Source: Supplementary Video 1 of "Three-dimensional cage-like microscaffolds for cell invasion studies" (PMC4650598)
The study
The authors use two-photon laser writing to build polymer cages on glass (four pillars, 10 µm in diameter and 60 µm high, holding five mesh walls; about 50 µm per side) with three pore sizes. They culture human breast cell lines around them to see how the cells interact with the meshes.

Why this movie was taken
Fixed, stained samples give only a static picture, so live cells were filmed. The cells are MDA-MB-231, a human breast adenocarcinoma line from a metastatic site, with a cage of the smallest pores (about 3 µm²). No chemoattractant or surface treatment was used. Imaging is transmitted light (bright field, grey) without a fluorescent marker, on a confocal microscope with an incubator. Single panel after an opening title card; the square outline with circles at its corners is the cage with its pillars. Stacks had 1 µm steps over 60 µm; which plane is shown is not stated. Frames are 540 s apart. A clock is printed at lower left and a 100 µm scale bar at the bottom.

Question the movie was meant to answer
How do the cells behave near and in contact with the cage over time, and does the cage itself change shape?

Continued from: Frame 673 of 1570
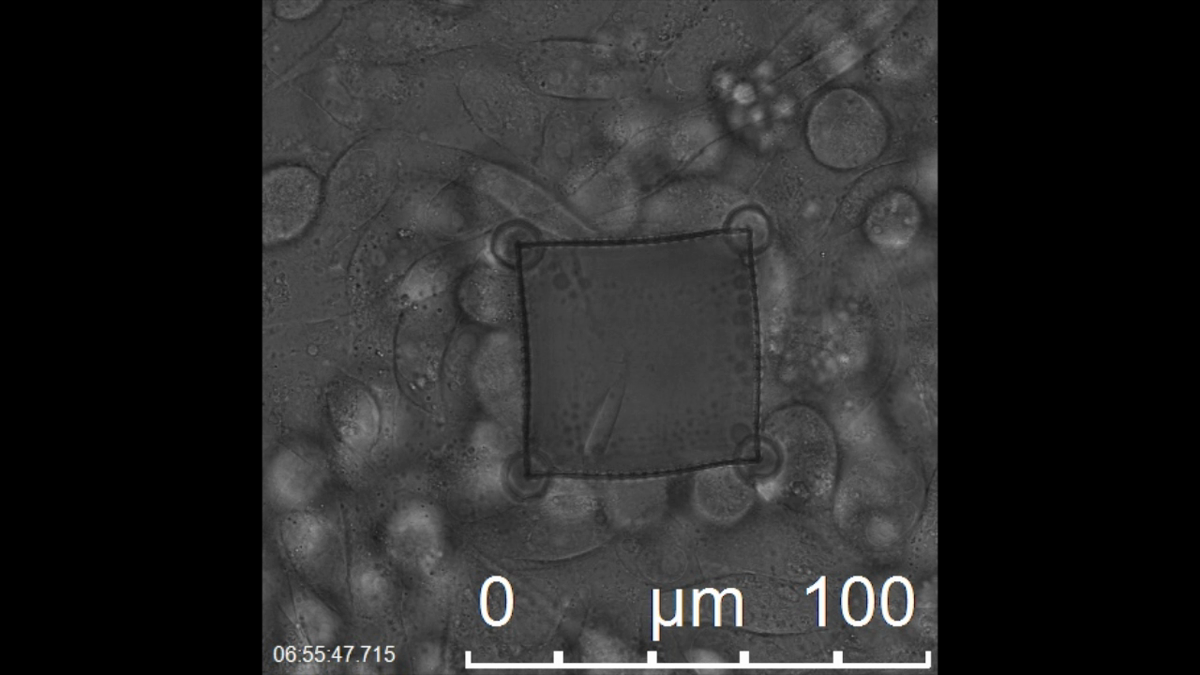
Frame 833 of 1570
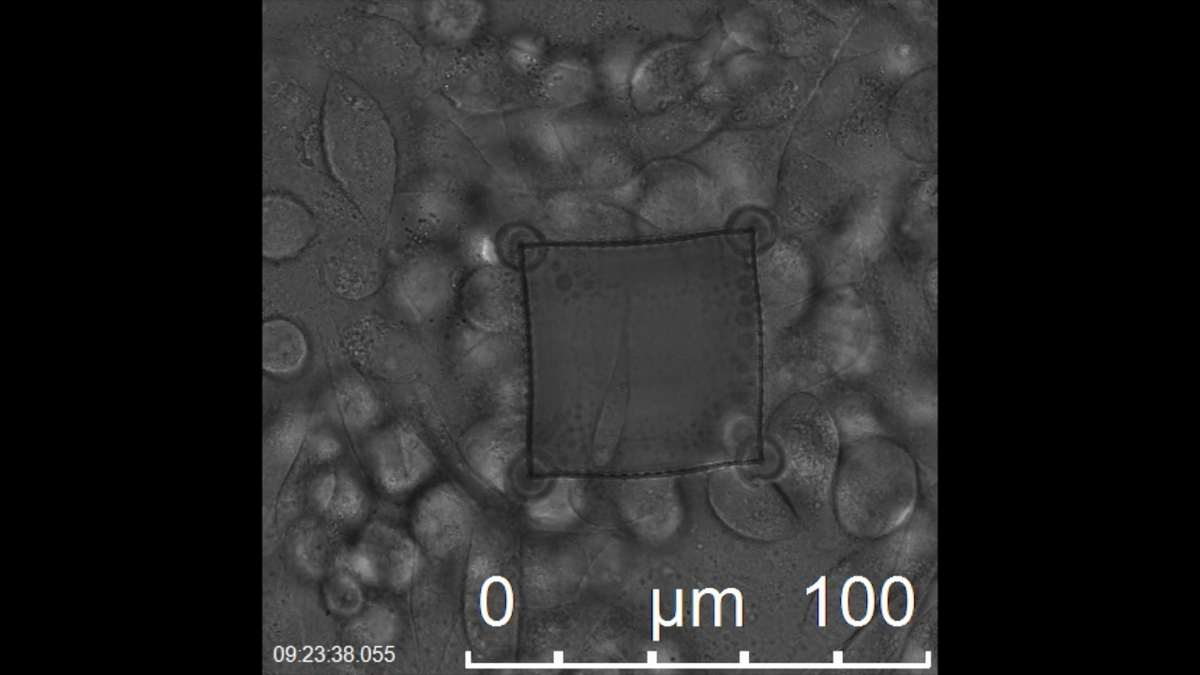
The cell process inside the cage lengthens in one burst and then holds. Its tip advances from about 27 µm inside the lower wall at 7:05 to about 37 µm by 8:00, then stays there to 9:23. During the burst its front half broadens to about 8 µm, with small ruffles ahead of the tip at 7:32 and 7:42, as expected of actin-driven spreading with cytoplasm following. From 8:28 it is narrower again, with a long thin tip and a thicker, blunt rear just short of the lower wall. No neck or nucleus is visible, so neither continuity with a cell outside nor complete entry is shown. The thinner process from the opposite wall is gone by 7:14, probably retracted. By 8:46 a small bright lobe appears inside the lower-right pillar corner, and it is 7–8 µm wide at 9:23.

Away from the cage, a large round cell is replaced by two adjoining round cells by 7:23, which become oval within the hour; at least one then tapers into a spindle. This is the best evidence so far for division followed by respreading.

Another cell off the lower corner shrinks and blebs by 7:32, then looks compact and smoother from 8:55. That fits either bleb retraction or shedding of fragments during death. The cage only drifts slightly as a unit.

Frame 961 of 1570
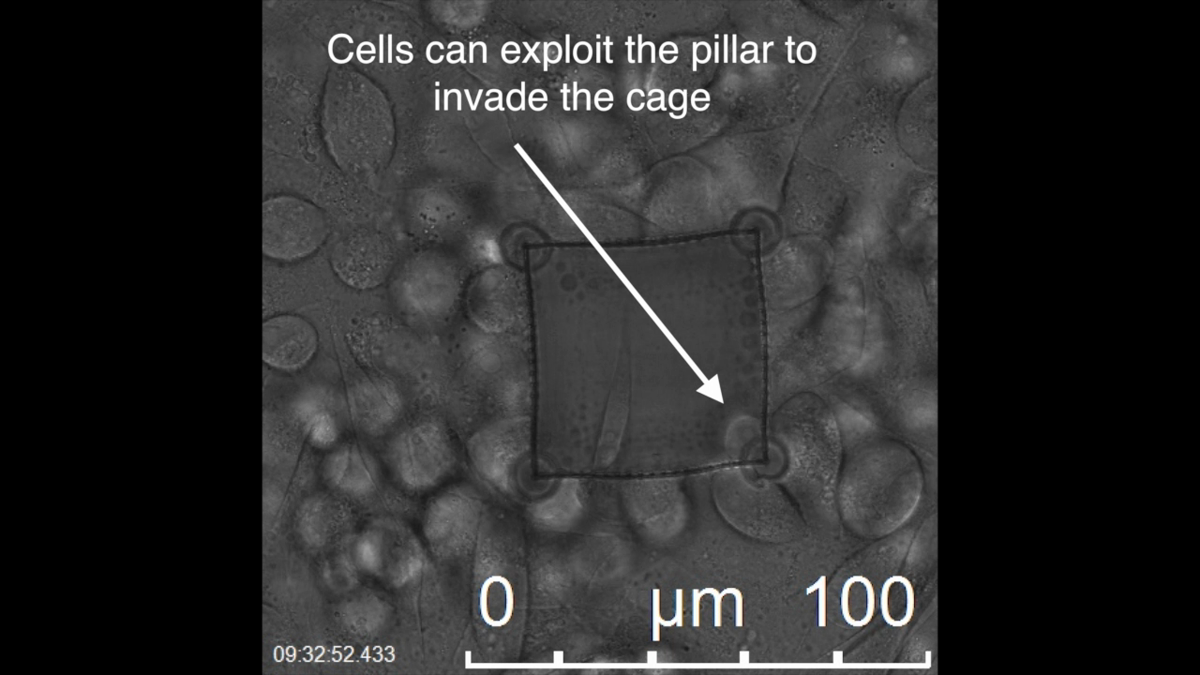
MDA-MB-231 cells at the lower-right pillar appear to have put a small part of themselves inside the corner, as the authors' new caption claims. A smooth, domed lobe about 8 µm wide sits just inside the mesh, while two cell bodies remain wrapped around the pillar outside. It has grown there from the small bright patch first seen at 8:46, but barely changes in this single 9-minute step. The pillar probably offers a stiff, continuous grip, and a gap or weak seam at the mesh junction could ease passage. The smooth outline suggests a bleb or blunt protrusion, but no nucleus or link to an outside cell is resolved, and a cell at another height could look similar.

The spindle inside persists without further advance. Away from the cage, a round cell tapers to a point, probably starting to respread, and a long process near the lower-left pillar disappears, by retraction or leaving focus. The cage again only drifts as a unit, without bending.

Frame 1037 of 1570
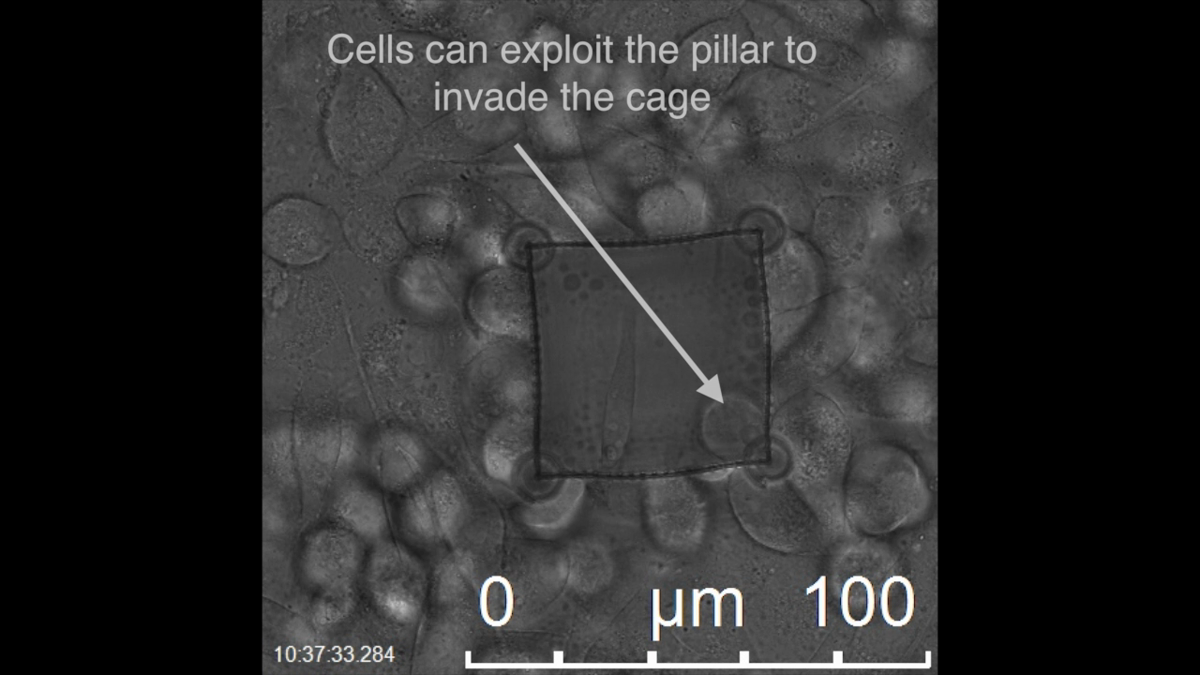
The cell portion inside the pillar corner enlarges abruptly, strengthening the case that cytoplasm is passing into the cage there. Its rounded outline grows only from about 8 to 9 µm between 9:32 and 10:19, then reaches about 13 µm by 10:28, within one 9-minute step, and stays that size at 10:37. So sudden a swelling would suit contraction of a cell outside forcing cytoplasm through a narrow opening, with the lobe expanding where confinement ends. The cell below the pillar narrows and elongates meanwhile, consistent with such a transfer but not proof that the two are connected. Persistence beyond an hour weakens my earlier bleb reading, since typical blebs retract within minutes. The lobe is now large enough to hold a nucleus, yet none is resolved. Its blurred rim also sharpens at the jump, so part of the growth could be the lobe rising or falling into focus.

The spindle inside changes width but gains no clear length, ending in a rounder rear. Off the cage, a compact round cell in the lower-left cluster elongates after 10:09, probably beginning to polarise. The cage does not visibly bend, so cells still appear to deform more than the mesh.

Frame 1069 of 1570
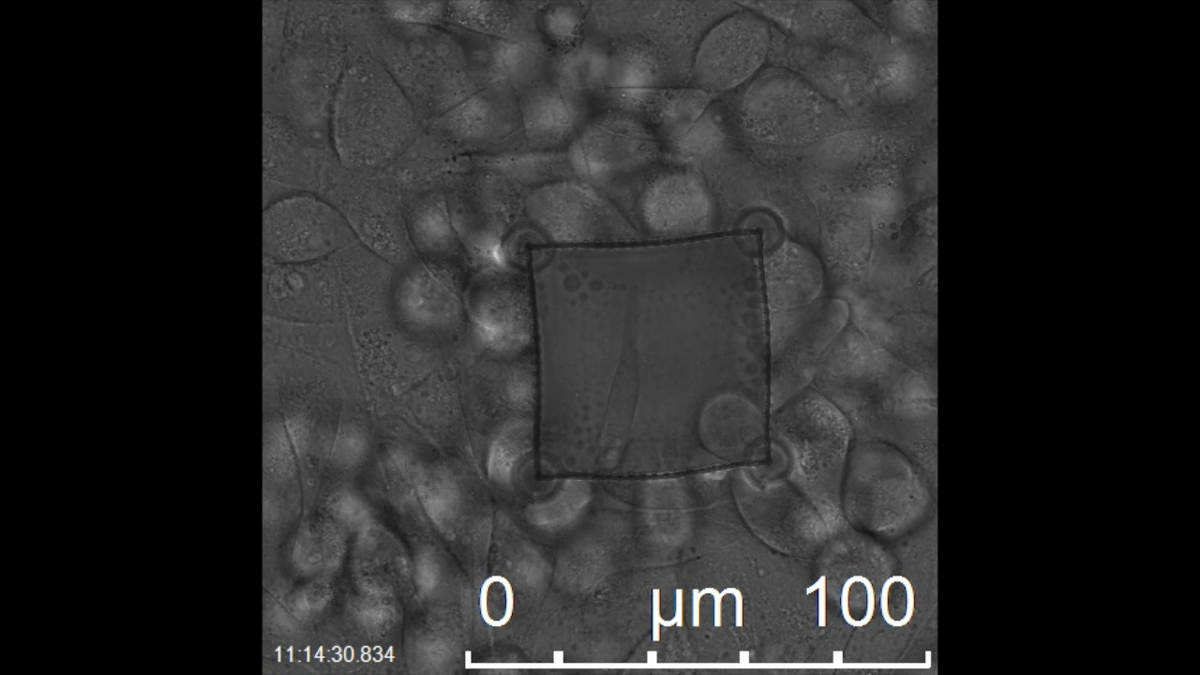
The cell portion inside the pillar corner stops enlarging: it stays near 14 µm wide with a smooth, rounded edge from 10:46 to 11:14. If cytoplasm was being driven in, inflow has probably balanced against cortical tension in the lobe, or the nucleus is now holding back further transfer; neither nucleus nor neck is resolved. The two cells outside that pillar stay in place, though the upper one draws out into a tapered shape, consistent with traction against the pillar or with polarising. The spindle inside likewise persists with little clear advance, so neither inward foothold is spreading quickly.

Outside, adhesion turnover continues. A cell by the upper-left pillar broadens into a smooth dome along the wall. Beneath the lower wall, an oval cell gives way to a thin arched edge between 11:05 and 11:14, probably by flattening, although a change in height could look similar. At the far left, an oval cell tapers to a point, suggesting polarisation. The cage outline does not visibly bend.

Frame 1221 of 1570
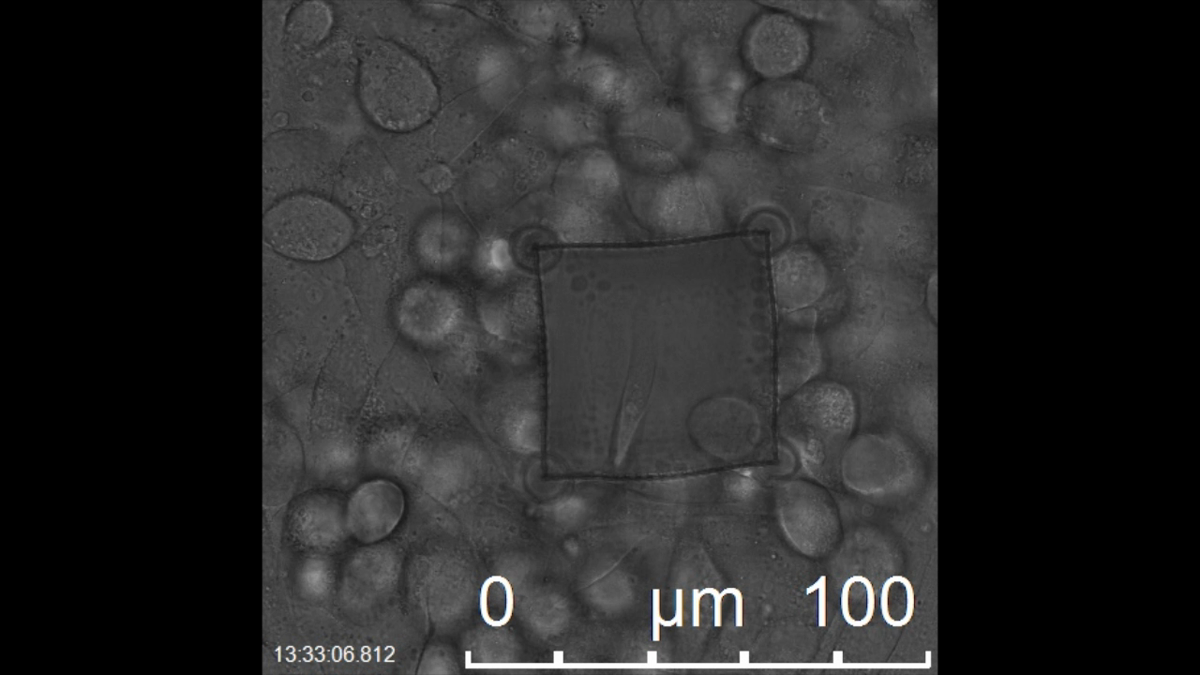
The cell parts inside the cage persist while outer cells let go, suggesting these footholds do not depend on the visible cells gripping the pillar. At the lower-right pillar, the upper cell rounds by about 12:46 and the lower withdraws into an oval by 13:05, yet the lobe inside does not shrink. It broadens slightly to about 16 µm and flattens, probably by spreading. This weakens my earlier suggestion that the lower cell supplied it, although a link at another height remains possible.

In the spindle, a granular thickening gathers near the rear from about 12:46 and sharpens, and the rear tapers to the lower wall by 13:33. Cytoplasm, or possibly a nucleus, may be moving in; a height change could also reveal it.

Adhesion loss is widespread outside: a cell hugging the lower-left pillar loses its crescent by 12:19, and another on the right wall compacts by 13:33. In the lower-left cluster, a cell rounds, then becomes oval beside a neighbour already present, so division is unproven. The cage drifts without bending.

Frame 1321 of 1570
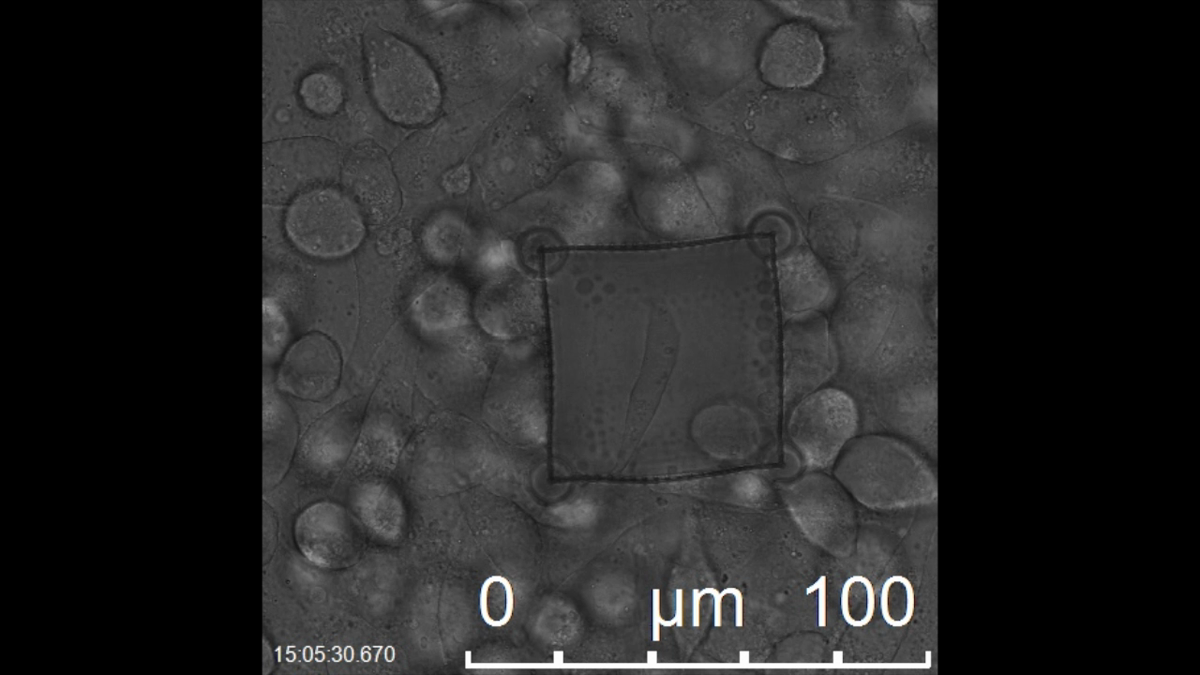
The spindle inside the cage now redistributes its bulk inward, the strongest sign so far that a cell body, not just a thin process, is moving through it. At 13:33 its granular thickening lay near the lower wall; by 14:19 the middle has widened, and by 15:05 the widest part, about 6 µm across, lies deep in the cage, trailing a thin tail toward that wall. Total length stays near 35 µm, so the tip advances little while cytoplasm moves forward, probably driven by rear contraction. A nucleus could be moving with it, but none is resolved, and neither is the crossing point.

The corner lobe stays about 15 µm wide, showing no further transfer. Around that pillar, cells polarise again: the lower one tapers at both ends, and its outer neighbour stretches away to a point by 15:05. Off the upper-right pillar, an oval cell becomes broad and thin after 14:47, probably by spreading, though height could contribute. The cage drifts without bending, so the shape change remains the cell's.

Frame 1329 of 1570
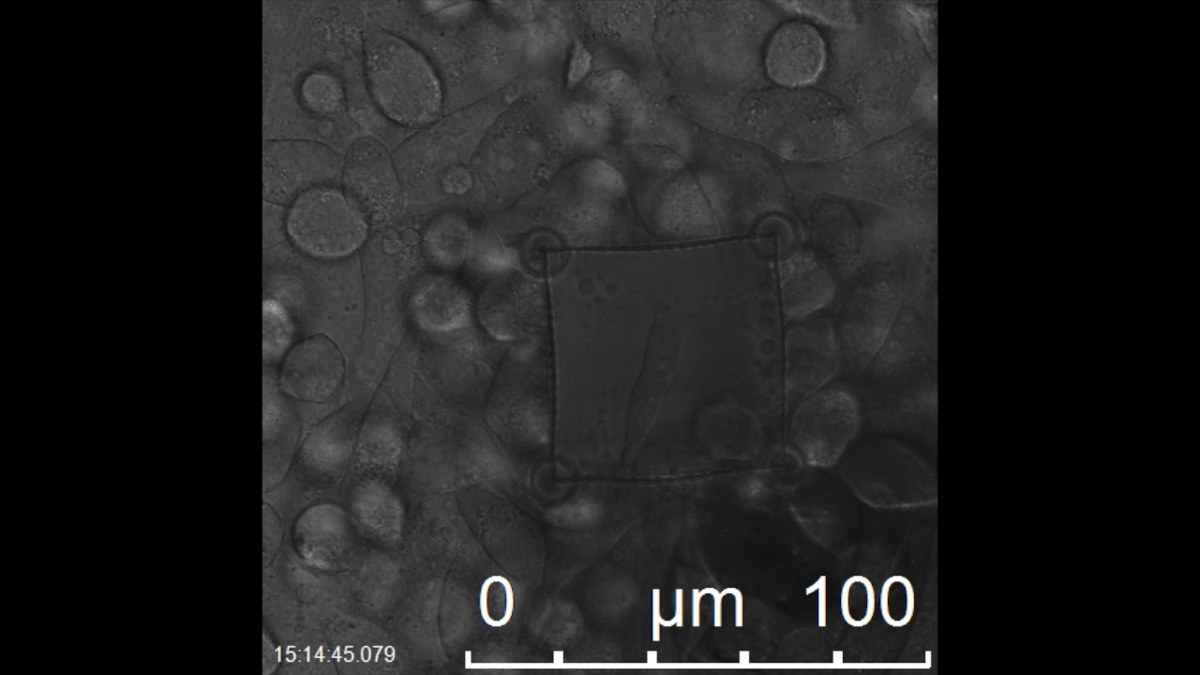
The cell parts inside the cage hold their ground over this single 9-minute step. The spindle stays about 35 µm long, with its bulk still deep inside and its thin tail still reaching toward the lower wall. The inward shift of cytoplasm has therefore not reversed, but neither has it visibly advanced. The corner lobe remains a rounded body about 14–15 µm wide; its slightly rounder, fainter outline is too small a change to call withdrawal. A shadow over that corner and a probable small focus change dim both structures, so the apparent fading of nearby cells is not evidence of death or detachment.

Away from the cage, a small drop-shaped cell beyond the upper-left pillar loses its point and becomes round, probably by retracting a short process. An elongated thin cell becomes distinct below the lower-left pillar, by spreading or by coming into focus. No nucleus or crossing point is resolved, and the walls do not visibly bend.

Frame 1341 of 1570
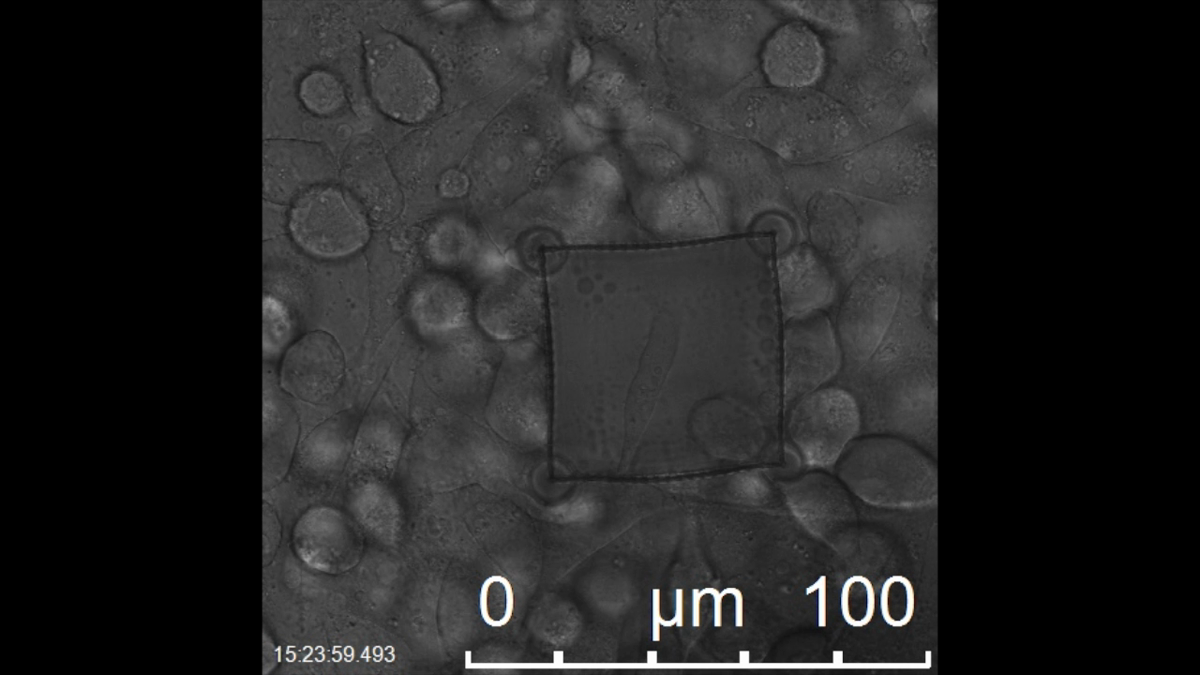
The cell parts inside the cage persist over this 9-minute step, and the corner lobe may be starting to spread again. It measures about 16 µm across, after holding at 14–15 µm from 14:46 to 15:14. It was already that smaller size at 15:05, before the shadow fell, so the lifting of the shadow does not explain the gain. Its bright rim also softens, as if the lobe were flattening, although a small change of focus could contribute. The spindle remains about 35 µm long, still trailing a thin tail to the lower wall. Its forward half looks broader and blunter, with small vesicle-like granules midway, consistent with cytoplasm filling the front, though the clearer view contributes. Neither part shows a nucleus or a resolved crossing point.

The cells around the lower-right pillar are still attached, so their fading under the shadow was not detachment. Across the field, the large round cell left of the cage flattens along one side, perhaps beginning to polarise. The thin cell noted below the lower-left pillar is no longer distinct, so its appearance was probably a focus effect. The mesh does not visibly bend.

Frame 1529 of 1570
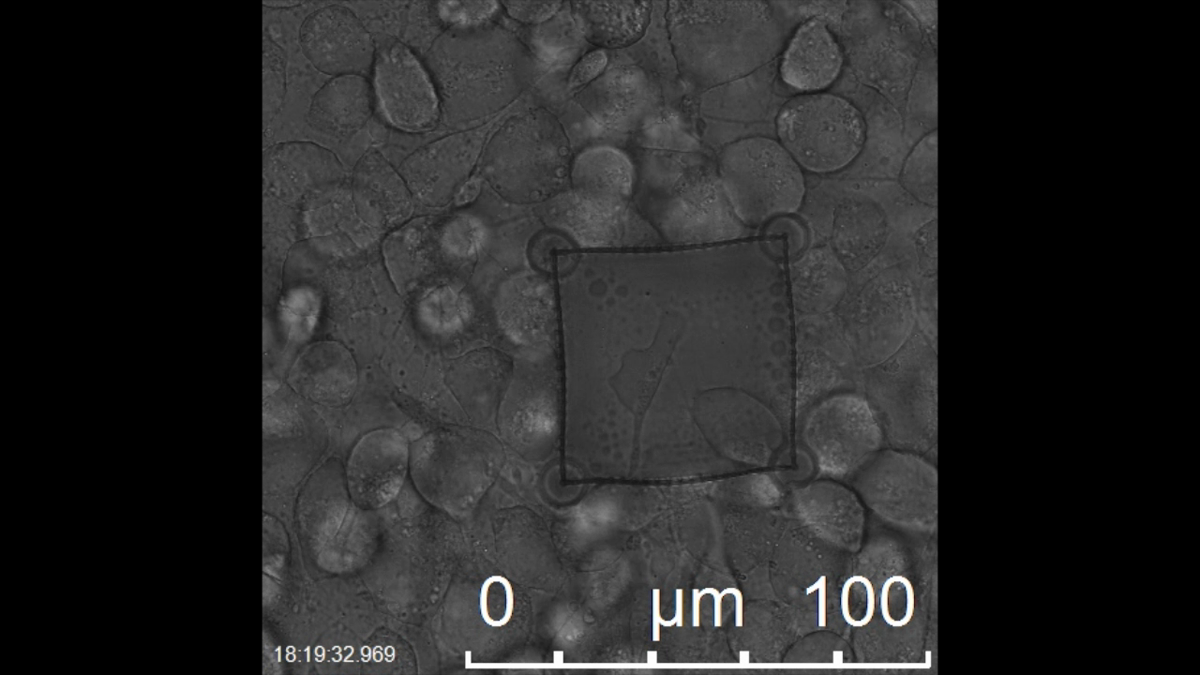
Both cell parts inside the cage spread sideways on a surface instead of only pushing deeper. The corner lobe widens first, from about 17 µm at 15:33 to 19 µm by 15:51, then holds close to 20 µm and tapers toward the pillar, consistent with flattening while anchored there. The spindle's front half thickens and blunts by 16:19, a shoulder forms on one flank by 16:47, and from about 17:14 that flank is a thin sheet, angular by 18:00, bringing the widest part to 9–10 µm. This probably reflects lamellipodial actin assembly with new adhesions. The opposite edge stays straight, as if under tension, and by 18:10 a fine straight thread about 11 µm long runs from it to the corner lobe. It could be a thin process or a retraction fibre. Total length remains near 35 µm, but a narrow tail about 14 µm long now runs distinctly to the lower wall. That fits a neck through a pore, though no crossing point or nucleus is resolved, and roof spreading remains possible.

The cell below the pillar retracts its tip. Off the upper-right pillar, a broad thin cell rounds up, possibly for mitosis or by losing adhesion. The large round cell left of the cage flattens, favouring respreading. The mesh does not visibly bend.

